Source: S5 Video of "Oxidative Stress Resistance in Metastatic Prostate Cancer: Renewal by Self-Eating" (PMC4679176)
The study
The authors expose PC-3 cells, a human line from a bone metastasis of prostate cancer that lacks functional p53, to plumbagin, a compound that generates reactive oxygen species. They follow the cells for up to 48 h by holographic microscopy, flow cytometry and gene expression.

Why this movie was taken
It is the untreated control for the films of cells given 2 µM plumbagin. Live, unstained cells are imaged in a flow chamber with a Tescan Q-PHASE holographic microscope, 10x/0.30 objective. There is no fluorescent marker: grey level reports dry mass per area, from -0.6 (white) to 3.9 pg/µm² (black), so darker means more mass per area. Single panel after an opening title card. Red arrows were added by the authors to point out cells. The printed clock reads 20:40 in the last frame, probably hours:minutes; the frame interval is not stated. Scale bar 50 µm.

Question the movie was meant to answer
How do PC-3 cells behave without the drug, in movement, shape, contacts with neighbours and cell fate, as a baseline for the treated cells?

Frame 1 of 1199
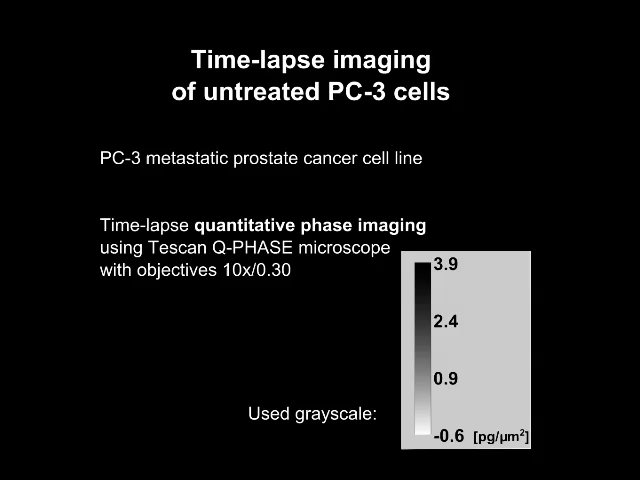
PC-3 cells are epithelial cancer cells from a prostate tumour that had spread to bone. In culture they crawl over the substrate: actin polymerisation pushes out thin lamellipodia, integrin adhesions grip the surface, and myosin contraction pulls the rear along. They also touch and part from neighbours, build up mass through growth, and round up to divide. Without functional p53 they lack one major route from damage to cell-cycle arrest or apoptosis, though other death pathways remain.

The companion films challenge these cells with plumbagin, whose reactive oxygen species can damage proteins, lipids and DNA once antioxidants such as glutathione are overwhelmed. Here the cells receive no drug, so any movement, contact, division or death is the baseline against which a drug effect must be judged.

No cells are visible yet; the title card only names the untreated line and gives the mass scale, so their starting state is unknown. On that scale, a thin lamella should look pale and a thick cell body or rounded cell dark. Because the signal is mass per area, a cell can darken simply by rounding up, without gaining any mass, and darkening alone will not separate mitosis from retraction or death.

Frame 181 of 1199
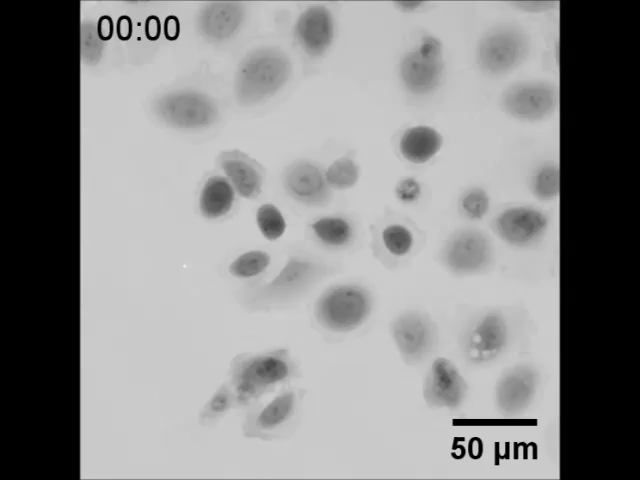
The untreated PC-3 population starts out sparse and very mixed, with most cells attached and with open substrate to crawl into. This is the first view of them, at 00:00, so it shows their state but not yet any movement.

Well-spread cells distribute their mass thinly and look pale, with small dense spots in the middle that are probably nucleoli, rich in RNA and protein. Several compact cells are much denser; one keeps a thin skirt of lamella around its dark body, so it is still adherent rather than fully rounded. Such cells could be poorly spread, retracting or nearing mitosis, and one frame cannot say which.

A few cells touch in pairs or a loose cluster, but most stand alone, so there is no continuous epithelial sheet. One cell holds pale, low-mass vacuoles, probably fluid-filled, and a small, granular round body may be a dying cell or a remnant. If so, some stress and death precede any drug and belong to the baseline.

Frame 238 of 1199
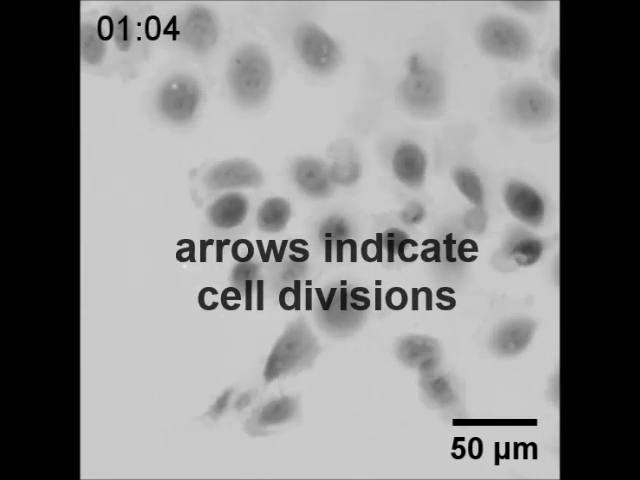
Many PC-3 cells are crawling, and over this first hour they make and break contacts, which suggests a loose, mesenchymal-like way of moving. The vacuolated cell pushes a broad pale lamella ahead while its body contracts into a dense lump behind, then travels roughly 50 µm. Its low-mass vacuoles therefore do not mean it is dying, which weakens my earlier link to stress.

A compact cell from the edge covers a similar distance, briefly joined by a thin strand to the granular body, then meets a small round cell and stretches into a spindle against it. In the lower cluster, the dense cell first extends a lamella away from its neighbours, then pulls free as a wedge, trailing fine strands that are probably retraction fibres.

Several dense cells become paler as they elongate or spread, so their density probably came from compact shape, not mitosis. The caption says the arrows mark divisions, but no cell visibly divides yet.

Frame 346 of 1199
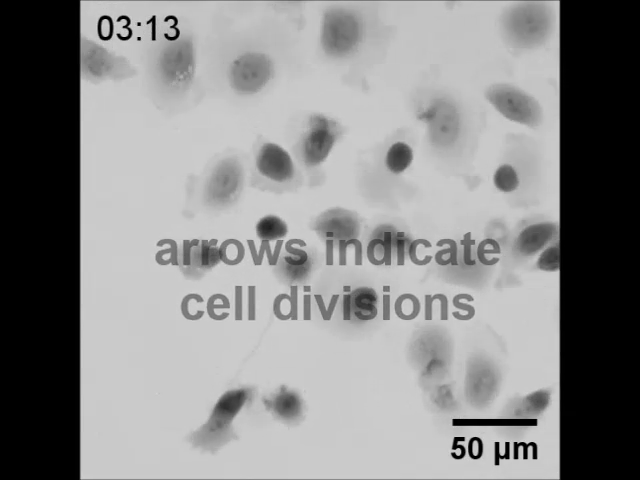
The untreated cells keep switching between spread and contracted states, but none has clearly divided in these two hours. Just below the centre, a pale, well-spread cell gathers into a dense round body within about 90 minutes, then keeps that density inside a broad thin lamella. Growth could not raise mass density so fast, so the cell is moving mass from edge to body, probably by actomyosin contraction, while actin holds or rebuilds the lamella. The dense cell above does much the same and travels little, so a broad lamella need not mean net migration. These compact bodies still have lamellae, which argues against full mitotic rounding.

The wedge cell in the lower cluster did not leave for good. It rounds up, crawls back over the small fragments, and stretches away with a lamella on its far side. A thin strand of roughly 70 µm links it to a cell above, probably a retraction fibre or membrane tether. Its neighbour becomes compact with a ragged edge, possibly ruffles or blebs, and its fate is open.

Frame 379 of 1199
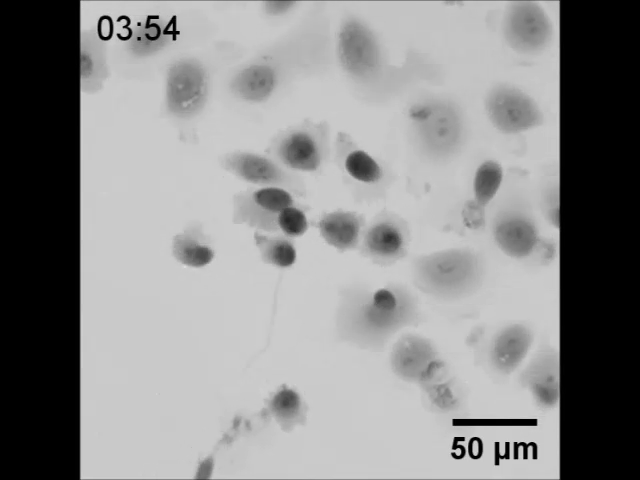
The PC-3 cells keep changing shape and direction rather than holding a stable front and rear, and none visibly divides in these 41 minutes. The dense cell above the centre and the one just below it repeatedly swing their thin lamellae to another side of the compact body, probably as Rac-driven actin protrusion shifts around the cortex. One cell toward the upper right rounds up darkly, then spreads into a single pale cell within about half an hour: a cycle of contraction and re-adhesion, not mitosis.

The wedge cell is the persistent mover. It stretches into a long spindle and crawls off, leaving small fragments, probably membrane torn from its adherent rear. The long strand stays with the upper cell and bends as if slack. Its visible far end does not follow the wedge cell and finally hangs about 25 µm from the fragments, which argues against a lasting cell-to-cell tether. Its ragged neighbour barely travels. Meanwhile, the compact round cell near the centre stays dense, then within minutes contacts the cell below it and the cell above.

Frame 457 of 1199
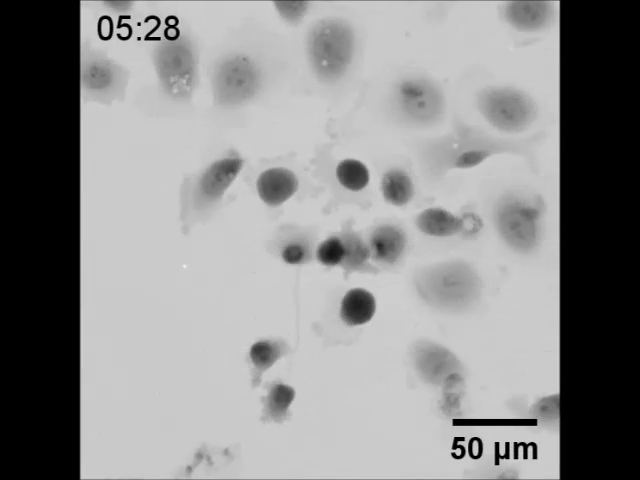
Two PC-3 cells may now be rounding up for mitosis, although no daughters appear. Just below the centre, the cell that swung its lamella about gathers its spread mass into a smooth, dense sphere. The dense body grows from about 13 to 20 µm across, and its broad lamella shrinks mostly in the last 15 minutes. A second cell, left of the upper dense cell, also ends round with little lamella left, but is less dense. Mitotic cells typically weaken adhesions and stiffen their actomyosin cortex; here, simple retraction remains possible until a cell splits or respreads.

Migration continues around them: one pale cell crosses roughly 85 µm in 94 minutes, then compacts beside the upper dense cell. The compact round cell switches partners, staying against the ragged cell to its right for over an hour. The granular body barely moves while a motile cell leaves and returns, consistent with a remnant.

The long strand's far end hangs free and moves with its upper cell until about 04:42. The lower cell then extends a lamella to it, and afterwards the strand spans the two, so a new contact may have formed.

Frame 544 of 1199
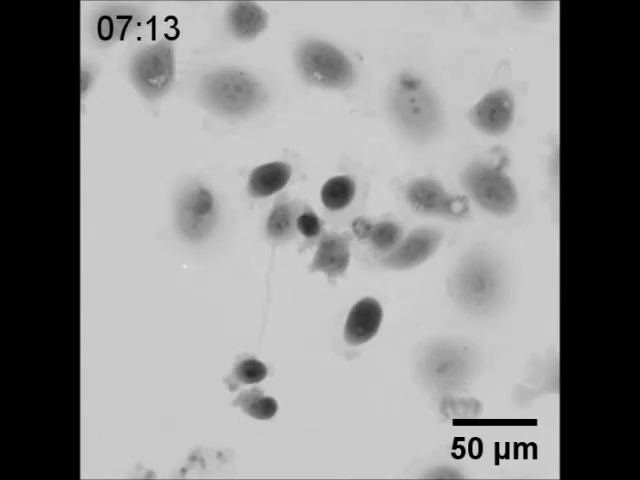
The PC-3 cell just below the centre was not entering mitosis, contrary to my suggestion: its dense sphere becomes larger and paler, briefly pear-shaped, then a single nucleolus-bearing oval, and darkens again by 07:13 without splitting. It probably relaxed and then regained cortical tension. The other rounded candidate stays a single cell, with lamella fringes returning at times, which also favours retraction over division.

The compact cell leaves its ragged partner by 06:37. The partner contracts, then respreads with angular edges, so it is motile and viable. As a dark spot in the next cell to the right disappears around 06:21, a pale, granular body appears beside it; the cell may have expelled it, or it may be debris that was hidden.

The long strand bows when slack and straightens as its upper cell and the nearer lower cell move apart, favouring a flexible tether between them after all. The lower cells meet, part as short spindles and meet again, so contacts remain temporary.

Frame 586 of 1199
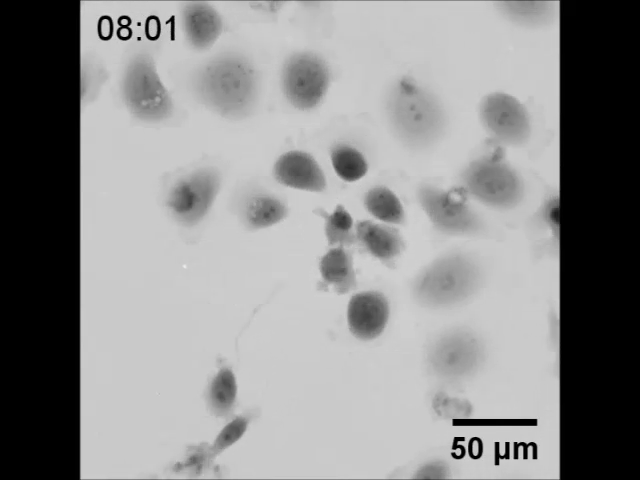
The PC-3 cells are trading neighbours rather than building stable junctions, and none divides in these 48 minutes. The compact cell by the ragged one protrudes a lamella upward, then toward the granular body, contracts into a dark ball beneath the upper dense cell, and finally spreads back against the ragged cell. The crescent-shaped cell on the right compacts and rounds its neighbour, moving about 30 µm. The upper dense pair nearly touch, then separate; the cell just below the centre pales and darkens again, still undivided.

Both granular bodies end up overlapping the cells beside them, the right-hand one after that cell spreads past it. The cells may be engulfing debris, as many epithelial cells can, but crawling under or over it would look the same.

The long strand's upper end separates from its cell by about 07:28 and swings freely afterwards, while its lower end stays near the lower cell. A lasting tether is therefore unlikely; it now looks like a flexible process or membrane thread attached to that lower cell.

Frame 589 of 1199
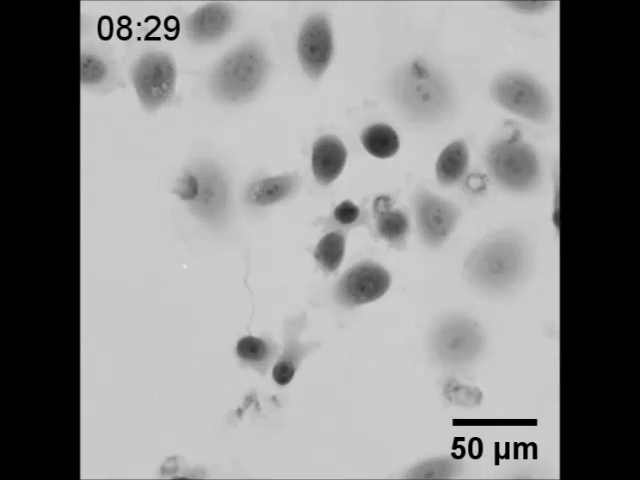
The PC-3 cells remain single and motile, with no visible division, but 27 of these 28 minutes pass unrecorded in one step, so contacts or brief rounding could have been missed. Cells and debris shift the same way by about 13 µm, so the field moved and part of the displacement is not migration.

The cell below the centre exchanges its near-sphere for an oval with a thin lamella, again consistent with cortical relaxation. The left-hand cell spreads wide and pale, leaving a dense crescent at its margin, perhaps a ruffle or adhering material. The two lower cells become compact with broad protrusions, changing position more than the common shift, and the long strand travels with the nearer one, which supports its attachment there.

The right-hand granular body now lies free between cells. The other one, which had overlapped the compact cell's right-hand neighbour, shows again as a ring at that cell's edge. Both separations weaken my engulfment suggestion; simple overlap is likelier. In the final minute, little changes.

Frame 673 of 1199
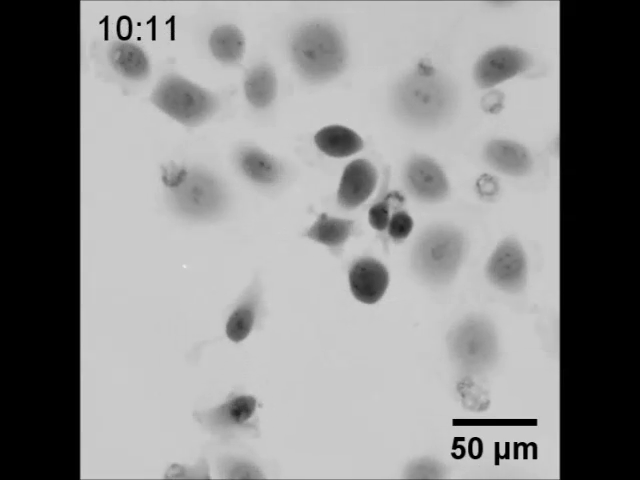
Two PC-3 cells complete mitosis, the first clear divisions of this baseline. The cell on the far right goes from spread and pale to a dense sphere within 18 minutes and is two daughters by about 09:15. The upper-left cell compacts by 09:04, becomes a sphere, and splits by 09:37. Cortical actomyosin and osmotic pressure probably round the cells, then a contractile ring cleaves them. The darkening is mainly mass gathered into a thicker body.

The upper-left daughters flatten and part within about 18 minutes while joined by a thin thread, probably a midbody bridge. One right-hand daughter respreads with visible nucleoli; its sister reaches the field edge and is lost from view. Near the centre, the compact cell and its ring-bearing right-hand neighbour, now touching, only resemble daughters: they were separate, and the compact cell drew close behind a broad protrusion. Its former ragged partner instead moves off to the left, spiky and spread.

The right-hand ring overlaps a migrating cell for about an hour, then is free again, strengthening overlap over engulfment. The cell below the centre again becomes dense without dividing.

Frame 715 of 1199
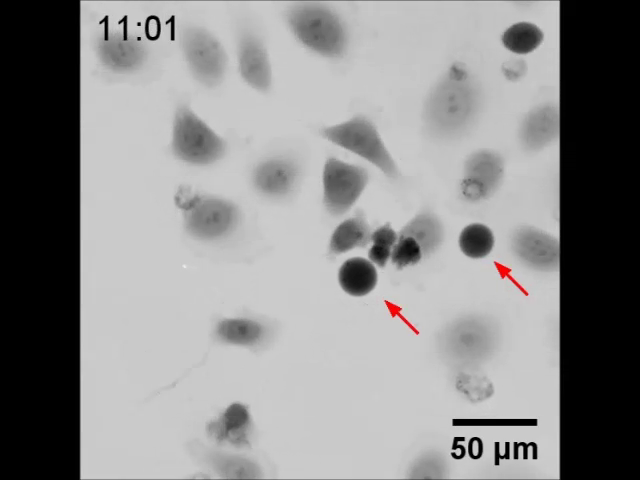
Two untreated cells are probably entering mitosis while two others contract and bleb in a way that resembles early apoptosis. The cell just below the centre becomes a smooth, dense sphere by 10:20 and stays that way for 40 minutes, without the lamella and relaxation of its earlier false starts. The arrowed cell to its right gathers from pale and spread into a sphere over roughly 40 minutes, most sharply between 10:35 and 10:55. Neither has cleaved yet. A cell at the upper right also compacts by 11:01, but one view cannot assign it.

The touching compact cell and its ring-bearing neighbour take another path. The compact cell extends long, thin processes up and down until about 10:40, then abruptly withdraws them; its neighbour darkens and roughens first. From 10:44 both are lobed clusters, consistent with blebbing as a contracting cortex detaches from the membrane. Caspase-cleaved ROCK1 drives such contraction in apoptosis (PMC8087448), and it needs no p53, but caspases are not measured here and living cells can bleb too.

The upper dense pair spreads and pales without dividing.

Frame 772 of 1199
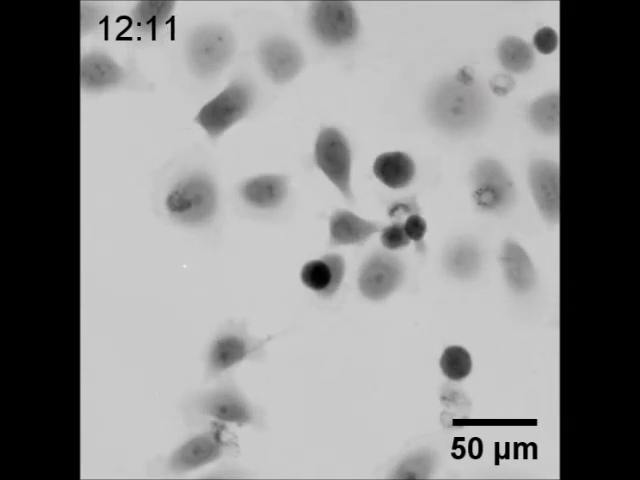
Three PC-3 cells complete mitosis, confirming both arrowed candidates and settling the upper-right cell I left open. The cell below the centre splits between 11:13 and 11:23, about an hour after rounding, and the cell to its right is pinched in two by 11:23. The upper-right cell cleaves around 11:35. An actomyosin ring, placed by the spindle, probably drives each cut.

The daughters re-adhere at different speeds. One right-hand daughter is pale and flat by 11:47, while below the centre one sister spreads and the other stays round and overlaps it; the extra darkness at the overlap is summed mass. Unequal spreading need not mean unequal inheritance.

The two lobed cells lose their blebs and part ways. The compact one regrows a fan-shaped lamella by 11:19 and stretches it into a strip about 35 µm long before drawing it in around 12:00, so it is still alive and its blebbing was reversible, as has been seen in stressed neuronal cells (PMC10329692). Its neighbour stays small, round and granular beside the low-mass ring and may be dying.

A pale cell at the lower right gathers into a dense sphere within 12 minutes, and the right member of the upper pair also rounds up; neither has divided yet.

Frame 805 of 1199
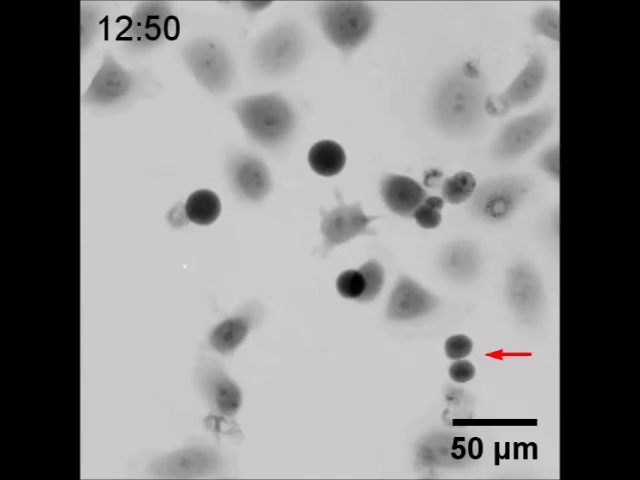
The lower-right PC-3 cell completes mitosis, and two more cells round up. After over half an hour as a sphere, it furrows between 12:35 and 12:43 and is two daughters by 12:50. The left member of the upper pair becomes a dense sphere over about 30 minutes. The left-hand cell does so within roughly 8 minutes after 12:35, leaving a granular ring outside it, so its dense crescent was probably adhering material rather than a ruffle. Both are mitotic candidates, still uncleaved. The upper pair's right member instead becomes oval and tapered without dividing.

The pair that blebbed overlaps, becomes lobed again by 12:31, then separates into a two-lobed body and a round, pitted one. Renewed cortical contraction could do this in a living or a dying cell, and the overlap hides which cell became which.

The formerly ragged cell, now tapered beneath the upper pair, thins and grows several spiky processes, perhaps protrusions or retraction fibres; one thin thread reaches the two-lobed body. Below the centre, the round daughter still overlaps its spread sister, so re-adhesion remains unequal over an hour after division.

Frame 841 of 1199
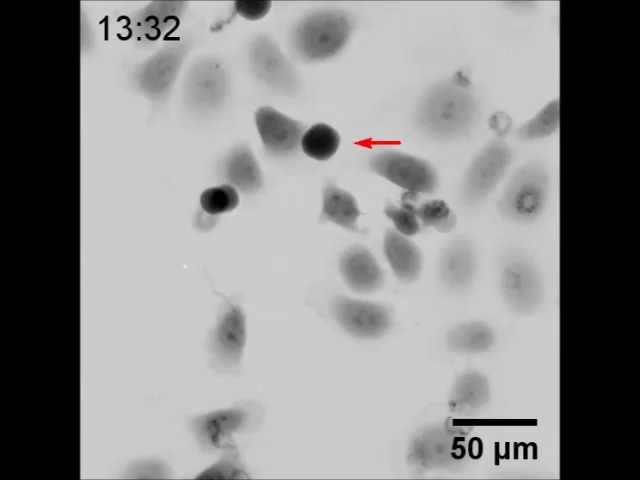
The left-hand PC-3 cell completes mitosis roughly 45 minutes after rounding, and earlier daughters finish re-adhering. By 13:19 its sphere looks smaller and denser, and by 13:26 two lobes flank a dark overlap. The spindle was therefore probably tilted away from the substrate, setting one daughter partly above the other; the dark centre is their summed mass. The arrowed cell, rounded since at least 12:50, remains a single sphere, perhaps still assembling its spindle or waiting for its checkpoint to be satisfied.

Below the centre, the round daughter stays dense until about 13:11, then flattens within 20 minutes into an oval much like its sister. This delayed adhesion shows the daughter was viable. The lower-right daughters spread and pale mainly between 13:04 and 13:19.

Of the two bodies that blebbed, the lobed one becomes more irregular in outline, while the pitted one swells a smooth, pale bulge, probably a large bleb filled with fluid, which points to death for that cell. A neighbour stretches across the debris to the pitted body, then shortens away, leaving it behind: contact without visible clearance.

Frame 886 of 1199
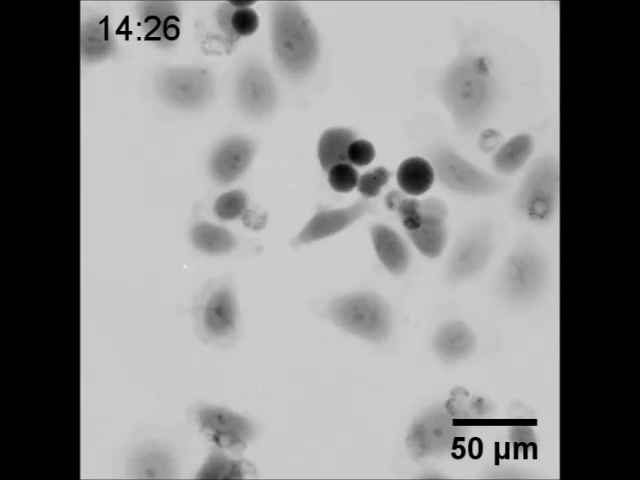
The arrowed PC-3 cell completes mitosis. By 13:43 it has lengthened and shows dense bands toward its two ends, probably condensed chromosomes separating in anaphase, and by 13:52 it is two round daughters. Both stay dense for the next half hour, so they have not yet re-adhered. A dark cell cut by the top field edge also becomes two by 13:43, probably another division.

The left-hand daughters support the tilted-spindle reading. The lower sister emerges pale and spread by 13:59, while the round one stays over its edge and flattens only between 14:19 and 14:26.

The oval cell above the blebbed bodies rounds up within about 25 minutes and remains a smooth sphere, a new mitotic candidate. The spiky cell becomes a long spindle, so its processes accompanied shape change, not death.

The lobed body extends a thin process by 14:08, then moves roughly 30 µm away from the debris in the direction of that process and withdraws it. It is probably a living cell crawling again, although a passive pull cannot be excluded. The pitted body stays behind with its pale bulge.

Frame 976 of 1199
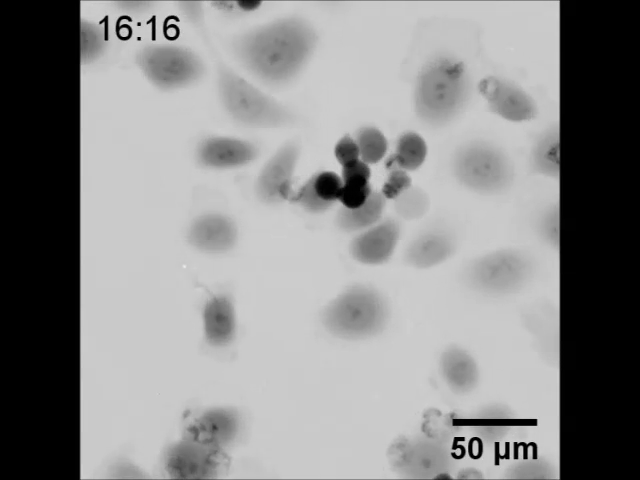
Two more PC-3 cells complete mitosis, and the central cluster gets crowded with rounded cells. The arrowed sphere above the debris is still single at 14:44, pinches at about 14:50 and is soon two smaller spheres. The oval cell touching the earlier arrowed daughters rounds within about 10 minutes, stays a sphere through 15:20, and has split by 15:28.

The lobed body that had crawled off proves viable. Partly hidden beneath one daughter, it comes out by 15:23 as a tapered cell and is a slim, adherent spindle by 15:52, so its blebbing did not commit it to death. The spiky cell does the opposite: between 15:56 and 16:11 it shortens into a small dense body and draws up onto a spread cell. The dense bodies piled up here are therefore not all new daughters, and the darkest patches are summed mass. Crowding probably limits access to the substrate. The right-hand daughters elongate and pale by 15:38 but are still compact at 16:16.

The spread cell that overlapped the debris crawls from under it, leaving the pitted body beside its smooth, low-mass disc, perhaps a swollen bleb or ghost; that cell probably died. A left-hand cell moves about 25 µm together with the granular ring, so debris can stick to a migrating cell and be carried.

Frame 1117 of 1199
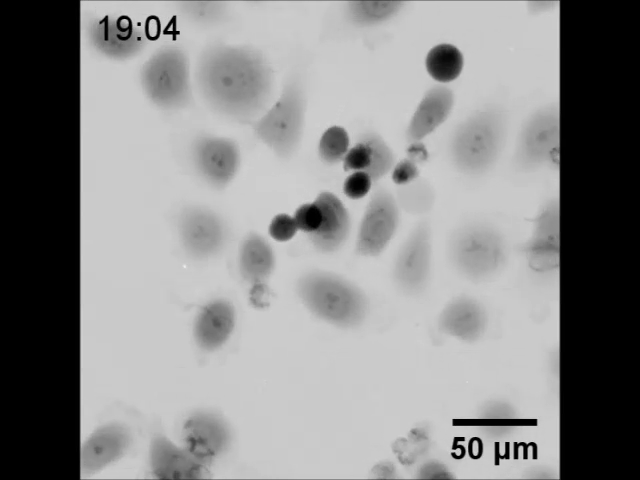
The crowded PC-3 cluster comes apart, but its cells recover adhesion very unequally. Two ovals at its upper edge show nucleoli by 16:43; the right one later becomes a spindle and crawls clear of the debris. By contrast, at least four small, dense, round cells are still not spread by 19:04, even with open substrate nearby, so crowding no longer seems a sufficient explanation. They have different histories. The left group holds at least two daughters of the recent divisions. In the right pair, the lower is the formerly spiky cell, and the upper is probably the spindle that had recovered from blebbing, drawn in by 16:38, so these two had been spread and motile before they contracted.

The left group turns ragged around 18:07. The lower cell of the right pair pushes out small blebs from about 17:26 and looks two-lobed until about 18:40, then is a single rounded body. That reversal argues against division and favours blebbing; death is possible but unproven.

The upper-right cell roams spread for two hours, becomes compact by 18:45, and is a smooth sphere about 22 µm across by 19:04: a new mitotic candidate, still uncleaved.

The granular ring travels roughly 60 µm with its cell at the leading end, so it is carried rather than simply towed. The low-mass disc stays put, as expected of an inert ghost.

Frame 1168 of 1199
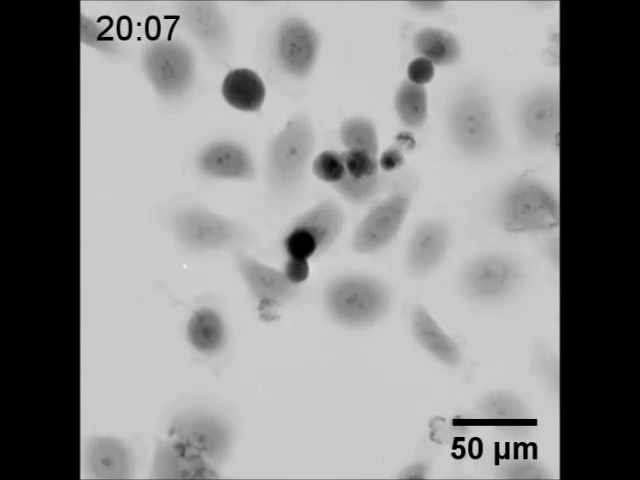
The upper-right PC-3 cell completes mitosis: its sphere lengthens by 19:23, probably in anaphase, and is two round daughters by 19:35. By 20:07 one is flattening while its sister stays spherical, the same unequal re-adhesion seen after earlier divisions. The large spread cell at the upper left stays flat until 19:46, draws in somewhat by 19:55, and is a dense sphere about 25 µm across by 20:07, with a small point that may be a last adhesion. It is a new mitotic candidate, still uncleaved.

In the central cluster, the oval daughter at the upper edge, already adherent with a nucleolus, had drawn in slightly at 19:04 and flattens again by 19:23, so brief tightening need mean neither division nor death. Of the two compact cells beside it, the upper turns lobed and stays so for about 50 minutes, and the lower becomes unevenly dense. Persistent blebbing could explain the lobing and may mean death, but the lobed cell is probably the one that blebbed and recovered before, and overlap with spread cells adds mass. The pair further left remains compact; its darkest body still overlaps a spread cell, which shifts beneath it.

